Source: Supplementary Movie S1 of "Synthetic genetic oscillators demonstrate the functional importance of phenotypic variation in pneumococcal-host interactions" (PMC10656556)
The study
The authors build synthetic gene circuits in the bacterium Streptococcus pneumoniae (D39V) using dCas9 and extended guide RNAs, and later use them to control production of the capsule, a virulence factor.

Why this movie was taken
To follow the basic circuit in living, growing cells. The strain (CRISPRlator, VL3757) carries three guide RNAs that repress one another in a ring. Each also represses one fluorescent reporter: mScarlet-I (called red in the paper), mNeonGreen (green) or mTurquoise2 (blue). In this strain the capsule keeps its natural regulation. Cells grow at 34 °C in a mother machine microfluidic device, in channels 1.7 µm wide, fed with flowing medium. Fluorescence images were taken every 5 min with a 100x objective. The frames carry no clock, scale bar or labels. The display colours are not stated for this file and may not match the paper's colour names, so which reporter gives the yellow-green and cyan seen here is unsure.

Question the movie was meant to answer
How does the fluorescence of individual cells and their descendants behave over time as they grow in the channels?

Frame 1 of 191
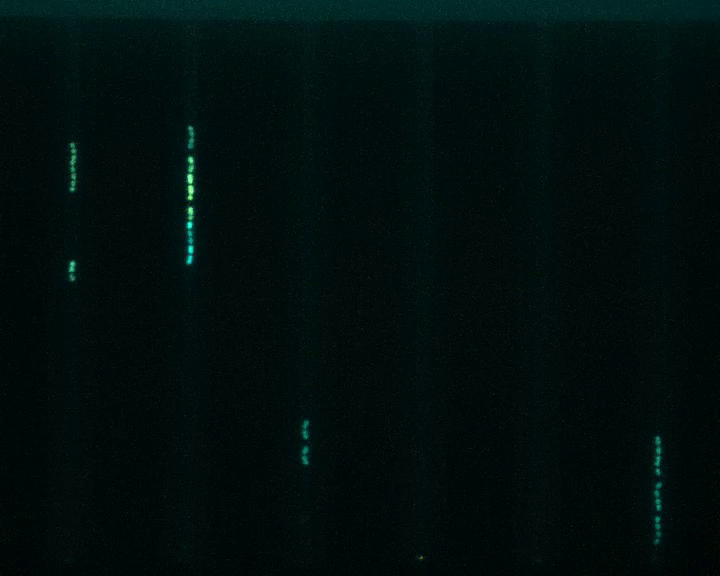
Pneumococci are ovoid cells that divide across their long axis, so sisters stay in line as pairs or short chains, and the narrow channels keep these lineages in order. In each cell, dCas9 loaded with one of three guide RNAs blocks transcription of the next guide in the ring and of one fluorescent reporter. Because each guide represses its own repressor's repressor around an odd-numbered loop, the circuit has no stable winner in principle and can cycle; an E. coli CRISPRlator does so every 10-12 h (PMC7265303). Reporter proteins are probably cleared largely by growth dilution, so fluorescence should lag behind promoter switching and pass to daughters at division. The movie tests whether lineages cycle and how long relatives stay in step.

At the start, the cells are sparse and most share one broad state. Four channels hold lit pairs or short chains, and paired lobes suggest diplococci or cells partway through division. The third and last channels hold cells with almost only the cyan reporter at a modest level, and the first channel adds a little yellow-green. The second channel differs: its brightest stretch carries much yellow-green over cyan, while its neighbours on the side away from the probable feeding channel are almost purely cyan. They may be separately loaded founders or relatives at different phases. One frame cannot distinguish oscillation from fixed differences between cells.

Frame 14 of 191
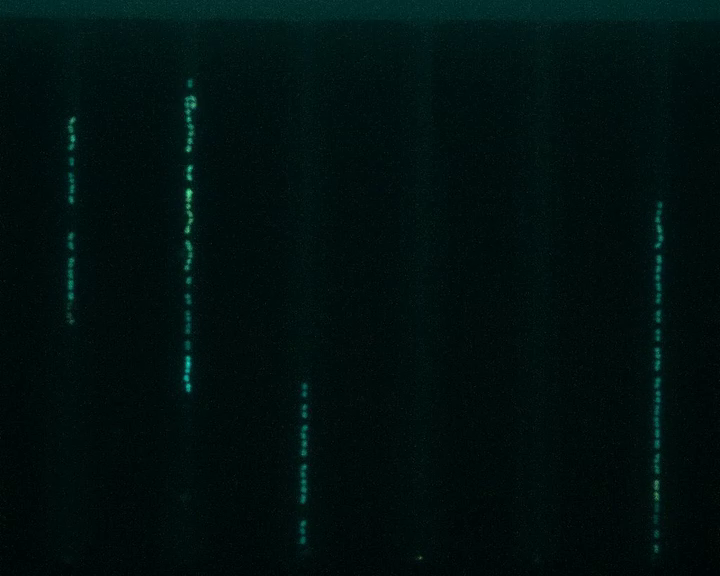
The pneumococci are growing exponentially, and dilution is now visibly reshaping their reporter content. The lit chain in the last channel lengthens about threefold in 65 minutes, implying a doubling time of roughly 40 minutes. In the brightest lineage, the strong yellow-green signal fades steadily as its cells multiply, as expected if guide-loaded dCas9 has shut that promoter and daughters share out stable reporter. Bleaching could contribute, but the dimmer chains hold their signal better, so their synthesis probably keeps pace with growth.

The cyan-rich cells at the far end of that lineage broke away early. One pair stayed bright while roughly doubling in length, suggesting continued production, slower dilution, or both. At the opposite end, a short chain disappears, probably carried off by the flow.

New differences also arise: near the far end of the last channel, a small neighbouring group turns more yellow-green than the cells around it. This may be a circuit switch in one sublineage, but no lineage has yet completed a cycle.

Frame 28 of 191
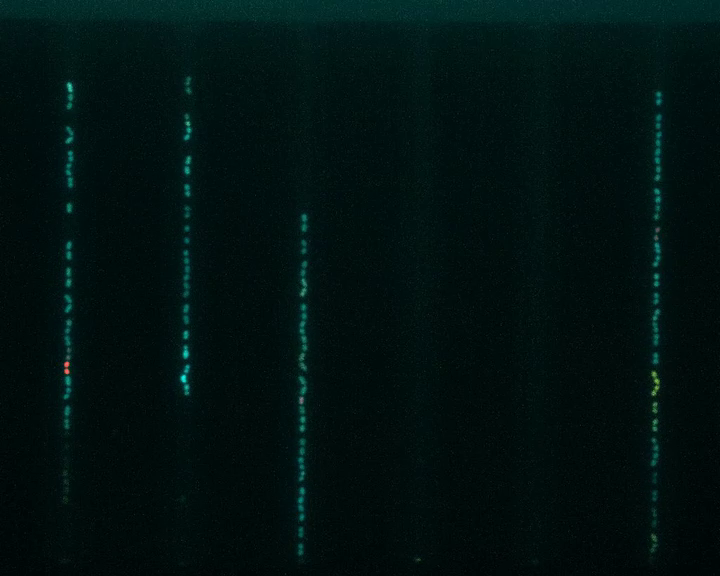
Individual sublineages are now leaving the shared state at different times, as expected if each cell's ring switches on its own clock. In the first channel, one pair within a uniform chain gains a third reporter, probably mScarlet-I, going from barely detectable to bright in about 15-25 minutes. Its kin stay unchanged, so the trigger is probably internal, such as chance loss of one guide's repression, rather than the medium. Fainter single cells in the third and last channels may be following. An abnormal or dying pair could also light up, so inheritance by daughters is the test.

The yellow-green group in the last channel already passes it: it roughly doubles while brightening, so synthesis outpaces dilution. In the second channel, the yellow-green stretch is pushed toward the opening and lost, so export contributes alongside dilution. The third lineage doubles in about 65-70 minutes, so the earlier 40-minute estimate does not hold for every channel.

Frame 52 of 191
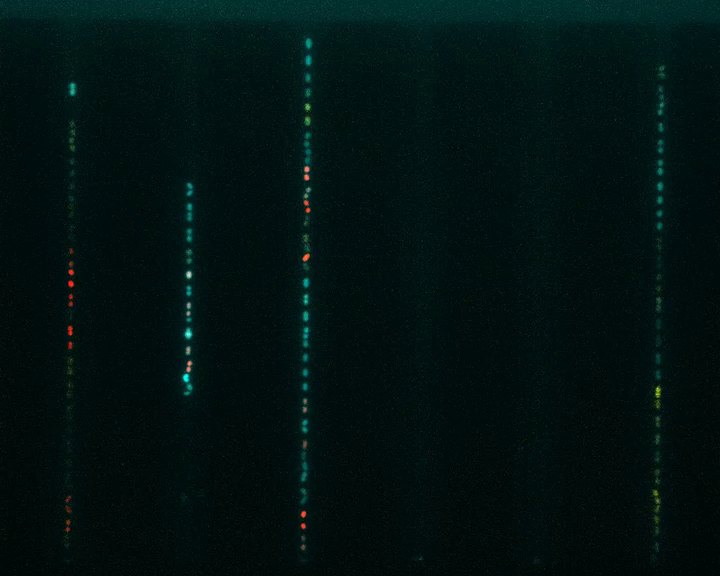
The ring is now switching to its third reporter, probably mScarlet-I, in several lineages independently over these two hours. The original mScarlet-I pair in the first channel passes the inheritance test: it grows into several pairs that keep the signal, so it was a heritable switch and not a dying pair. Growth then pushes this group toward the opening and out.

The mScarlet-I cells there now are a second, separate set, some of them at the closed end. They arise deeper, among cells whose cyan reporter had already faded, which fits dilution of an old reporter before the next guide's target is released. In the second and third channels, mScarlet-I rises while cyan is still present. The third channel's closed-end cells are the clearest case: they stay cyan until about 50 minutes into this interval, then turn mScarlet-I without leaving the wall. In the last channel, the yellow-green group peaks and is exported, while new yellow-green groups appear among fading cells deeper in, with no clear mScarlet-I between.

The bright cyan cells at the second channel's inner end barely move or dim, so they probably grow slowly. Relatives are drifting out of phase, but no followed lineage has completed a cycle.

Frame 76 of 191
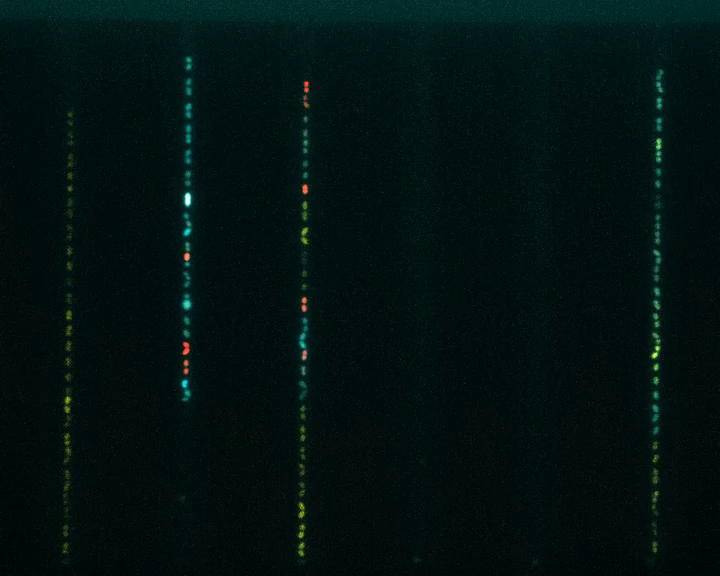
The ring is now moving on to its next state, and two successive steps can be read in one followed group. At the third channel's closed end, the cells that were cyan and then mScarlet-I now become yellow-green over roughly an hour, without leaving the wall. The first channel's closed-end mScarlet-I cells do the same; its other mScarlet-I groups are instead exported. Orange cells mark the overlap, when the next promoter is already released.

The mScarlet-I signal of switching cells falls far too fast for dilution. In both groups the summed signal of the brightest cells drops about eight- to tenfold in some 40 minutes, less than one doubling, while mScarlet-I cells in the second channel stay bright, which argues against bleaching. Turnover of the protein is a possible cause; the display range may exaggerate the fall.

In the last channel, the bright yellow-green group leaves, while many cells deeper in gain cyan over residual yellow-green. The order is therefore probably cyan, mScarlet-I, yellow-green, cyan; the last link still comes from a different lineage.

The second channel lags: its chain lengthens only about 1.6-fold in two hours. Its inner mScarlet-I cells lose their cyan, but a few very bright cells persist without obvious division, probably because slow growth lets reporter accumulate.

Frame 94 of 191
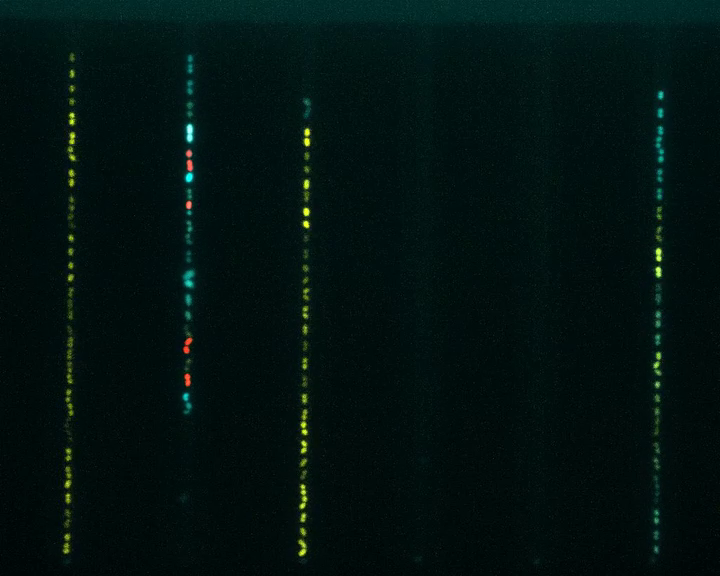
The ring is moving through yellow-green and into cyan, and the last channel now shows that step among cells that stay put. At its closed end, yellow-green cells gain cyan as the older signal fades over about an hour, supporting the proposed yellow-green-to-cyan link; no single lineage yet closes the loop.

The first channel is a stage behind: its chain brightens in yellow-green and holds that despite continuous growth, so the promoter is probably still derepressed. In the third channel, growth exports the mScarlet-I and mixed cells. Yellow-green cells replace them, and a few pairs brighten sharply while close neighbours stay dim, so relatives still differ in timing or synthesis rate.

The second channel barely lengthens, yet a faint cell beside a bright cyan one becomes a strong mScarlet-I pair, so switching continues despite slow net growth. Its brightest cell is now longer and two-lobed, correcting the earlier impression that it was not dividing: it is probably dividing, only slowly.

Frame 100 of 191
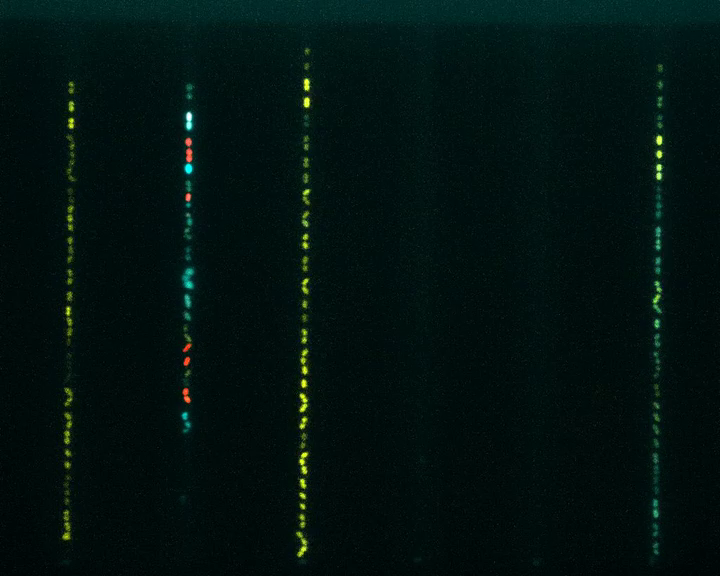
Growth and export now reshape the lineages more than new ring switching does. In the first channel, a dim stretch moves outward as the cells behind it lengthen about 1.5-fold in 30 minutes, a doubling time of roughly 50-55 minutes. Those cells stay yellow-green, so production probably still offsets much of the dilution.

The third channel loses its leading bright pairs to the opening; cells deeper in keep or modestly raise the yellow-green signal, so most of this chain has not yet moved on. In the last channel, outer cyan cells leave, while many inner cells lean further toward cyan over fading yellow-green. The few bright yellow-green pairs keep their state, so close neighbours remain in different phases.

The second channel lengthens only about 10%, and an mScarlet-I pair there moves apart, consistent with completed separation. Its brightest two-lobed cell makes no clear progress, leaving slow division unproven. With so little dilution, its reporters would persist long after a promoter shuts off.

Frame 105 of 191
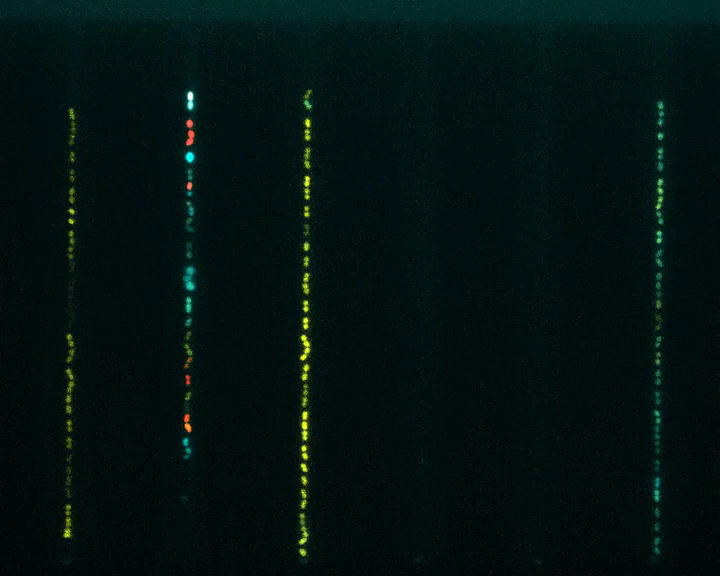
The ring's next steps now appear in cells that had lagged. In the second channel, some deeper mScarlet-I cells turn orange over these 25 minutes as yellow-green signal builds on the older reporter, matching the proposed mScarlet-I-to-yellow-green step. One of them loses about four-fifths of its mScarlet-I although the chain lengthens only about 15%, so dilution cannot explain the loss; the pair nearer the closed end keeps most of it. This chain spreads both ways around a nearly stationary cyan cluster. The brightest two-lobed cell and the mScarlet-I trio beside it barely change, so those cells may be nearly arrested.

In the third channel, one pair gains cyan over yellow-green while adjacent cells stay strongly yellow-green, so the next switch again begins in a small sublineage.

Growth exports the last channel's bright yellow-green pairs before their next state can be seen, leaving a mostly cyan-leaning chain. The first channel's inner segment lengthens about 1.35-fold, doubling in just under an hour. Its outer cells dim somewhat, perhaps the start of repression, but no successor reporter is evident.

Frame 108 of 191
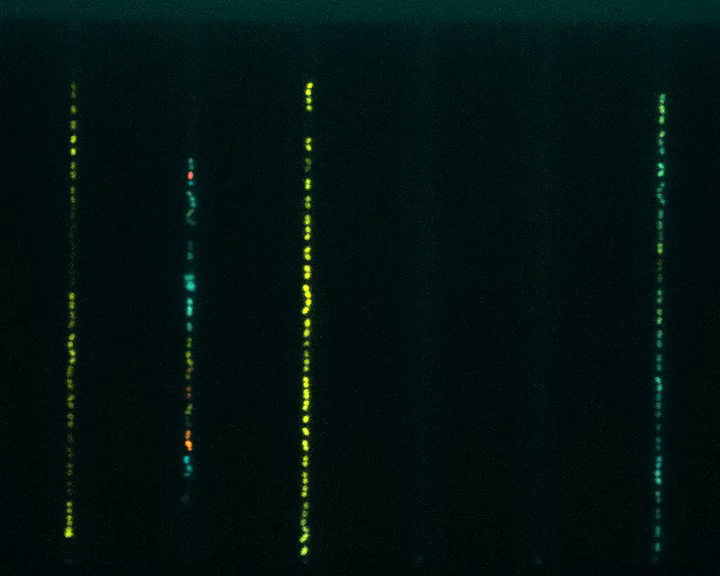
Detachment now removes the second channel's probably slow-growing cells more abruptly than growth could. The brightest two-lobed cell is gone within 5 minutes, and the mScarlet-I trio and bright cyan cell within 10, while the cyan cluster deeper in stays put. They probably broke from the chain and were carried out by flow, so whether the two-lobed cell could divide stays unresolved.

Deeper in that channel, one mScarlet-I cell resolves into two lobes and loses about 60% of its signal in 15 minutes, although the inner chain lengthens only about 7%. A tip mScarlet-I cell in the same channel holds its signal meanwhile, so neither dilution nor bleaching explains the loss. Its yellow-green neighbours keep brightening, which fits a cell leaving the mScarlet-I state and clearing that protein; leakage from a damaged cell is another possibility. The pair nearer the closed end remains orange.

The first, third and last channels lengthen about 1.2-fold, doubling in roughly 50-60 minutes. The third holds bright yellow-green despite this dilution, implying continued synthesis, but its cyan-gaining pair is exported before its switch can be followed. The last channel stays mostly cyan-leaning.

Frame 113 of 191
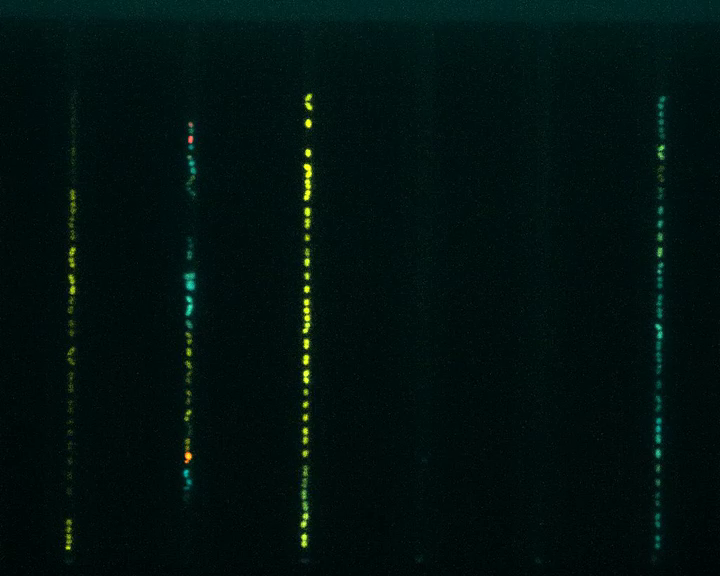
The ring is now probably turning yellow-green off in channels that had held it, so dilution wins over synthesis. In the first channel, the inner cells dim while their stretch lengthens about 1.4-1.5-fold in 25 minutes. Falling signal during fast growth fits repression, although no successor reporter shows yet and the closed-end group dims less. In the third channel, cells near the closed end fade and look slightly greener, perhaps early cyan, while outer cells stay bright and are exported.

The second channel shows two steps side by side. Its deeper mScarlet-I cells lose that reporter and become yellow-green, and one of the orange pair shifts the same way, supporting the proposed order. At its outer tip, a cyan-grey cell gradually gains mScarlet-I. The outer group then jumps outward within 5 minutes, too fast for growth here, so it has probably detached.

In the last channel, residual yellow-green keeps fading as cyan persists through growth, implying continued cyan production.

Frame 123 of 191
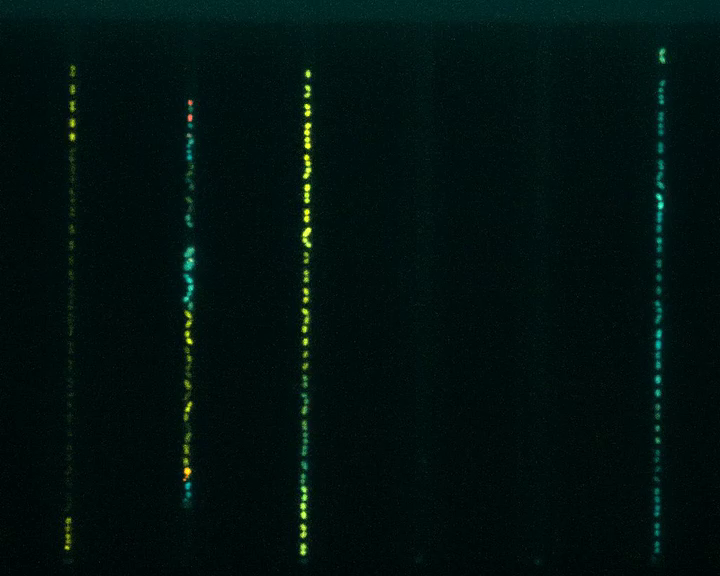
The proposed yellow-green-to-cyan step now appears in a followed group that stays in place and grows. In the third channel, the fading cells near the closed end gain cyan and their stretch roughly doubles over 50 minutes. Cells on both sides remain mostly yellow-green, so this is probably a switch inherited within one sublineage. The innermost group also about doubles without its yellow-green fading much, implying continued synthesis, although it too now carries some cyan.

In the first channel, the dim middle stretch expands outward and falls close to background, consistent with yellow-green being repressed and diluted, though no successor is visible. The closed-end group keeps its signal but barely lengthens, so it may look "on" simply because it is hardly growing.

In the second channel, yellow-green brightens in the inner chain and the orange cell turns yellower, another sign of mScarlet-I giving way to yellow-green. The tip mScarlet-I cells persist. The nearly stationary cyan cluster finally shifts outward late in the interval, probably pushed by growth behind it.

The last channel loses most residual yellow-green and is now nearly uniformly cyan.

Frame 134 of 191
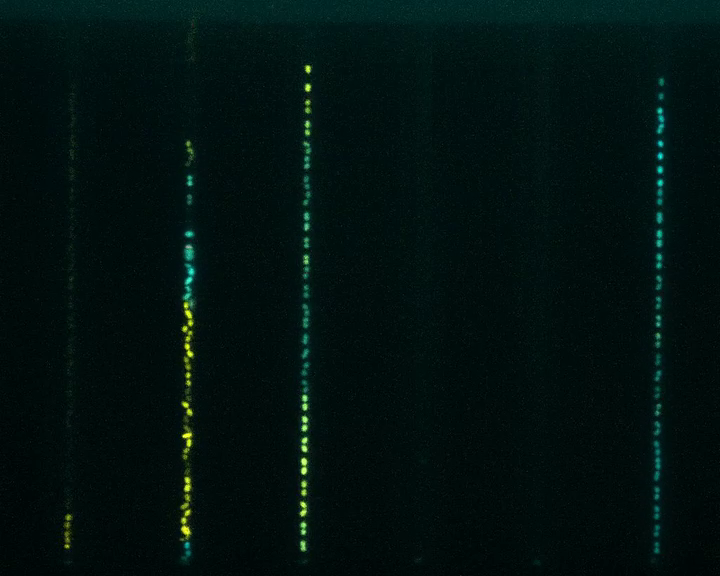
The yellow-green-to-cyan switch in the third channel looks inherited rather than spreading. The innermost group lengthens about 2.2-fold in 55 minutes, a doubling time near 50 minutes, and the cyan-gaining stretch expands with it. That common expansion accounts for the new extent of the cyan stretch without neighbours having to convert, while the yellow-green cells ahead are exported. The innermost cells stay bright despite such dilution, so their yellow-green promoter is probably still active, although they also carry cyan, an overlap between the two states.

In the second channel, the inner chain lengthens about 1.4-fold and brightens in yellow-green, while the orange cell loses most of its mScarlet-I, completing that step in place. This chain also slips abruptly toward the closed end early on, then the tip mScarlet-I cells disappear within 10 minutes, probably by detachment.

The first channel's growing cells fade almost to background, with at most a faint hint of cyan; its lit closed-end group still does not lengthen. The last channel stays cyan through continued export, with no mScarlet-I successor yet.

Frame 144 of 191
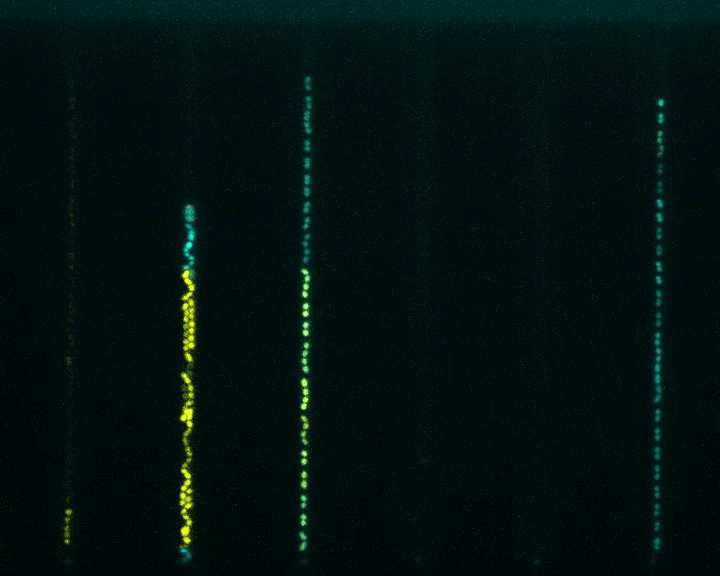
The third channel's innermost lineage is advancing through the yellow-green-to-cyan step. The group lengthens about 1.8-fold in 50 minutes, doubling in roughly an hour, and shifts greener as a whole: its total cyan nearly doubles while yellow-green, diluted faster than it is made, is still abundant. The sharp boundary with the cyan stretch simply moves outward with growth, further evidence that state is inherited and not passed between neighbours. The yellow-green cells at the leading end are exported, leaving cyan cells there.

In the second channel, growth goes sideways. The yellow-green chain lengthens only about 1.15-fold, but its outer part progressively packs into two files behind the cyan cluster, which moves little after an early outward shift. The cluster, tipped by a broad cell, probably resists being pushed, so length now underestimates growth here. Yellow-green stays bright, implying continued synthesis. The cells beyond the cluster disappear, probably by detachment.

The first channel stays near background except for one cell deep in the chain that begins to regain yellow-green alone; its closed-end group barely grows. The last stays cyan, still without an mScarlet-I successor.

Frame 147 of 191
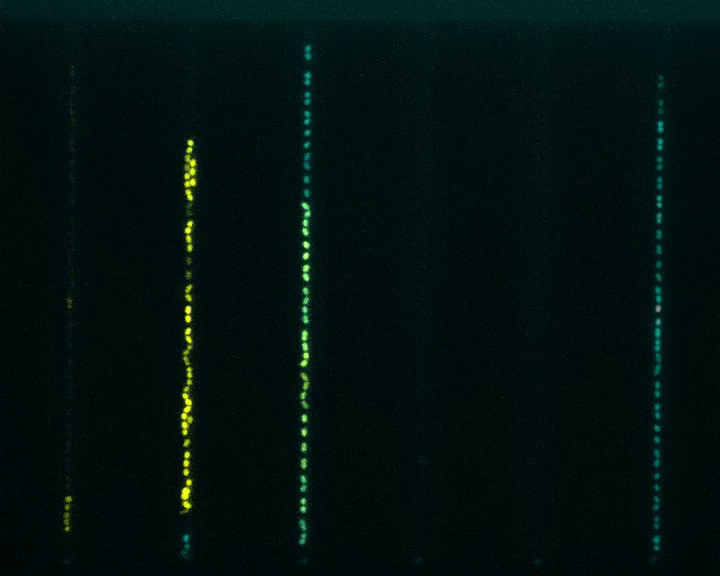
The last channel probably shows the long-awaited cyan-to-mScarlet-I step. One cell within the cyan chain turns pale in the second half of this 15-minute interval and then strengthens, as expected if mScarlet-I is accumulating over residual cyan. Its neighbours stay cyan, so the onset is again cell-specific. Its descendants must keep the signal to exclude a dying cell.

The second channel supports the plug idea: its cyan cluster shifts outward and is gone 5 minutes later, taking some outer yellow-green cells with it. The remaining chain unpacks into mostly single file and slides away from the small cyan group at the closed end. Its abrupt lengthening is thus mainly mechanical release, not growth.

The third channel's innermost lineage lengthens about 1.2-fold and grows slightly greener, consistent with continuing cyan gain. In the first channel, near-background cells keep expanding quickly while the lit closed-end group does not lengthen, so dilution still separates their signals.

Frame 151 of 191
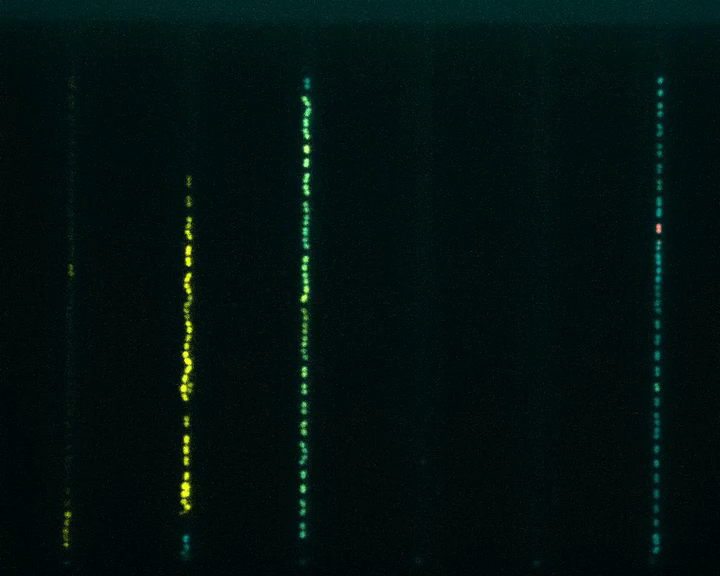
The cyan-to-mScarlet-I switch in the last channel is strengthening within its founder. The pale cell becomes strongly mScarlet-I over 20 minutes and now forms a two-lobed pair, so it is growing and probably dividing, which argues against a dying cell. The stretch behind it lengthens only about 1.3-fold, too little for cyan dilution alone to explain the shift, so new mScarlet-I must dominate. Neighbours stay cyan. This channel has now passed from yellow-green through cyan to mScarlet-I; only a return to yellow-green would complete the cycle.

In the third channel, the yellow-green lineage grows about 1.3-fold, pushes out nearly all leading cyan cells and grows greener, especially in mid-lineage, consistent with further cyan gain.

In the second channel, the outer packed cells leave within 5 minutes, after the chain gaps beside dim cells. The remaining chain lengthens about 1.3-fold yet stays bright, implying continued synthesis; some of that length is spacing between cells. The first channel's closed-end group slips inward without lengthening.

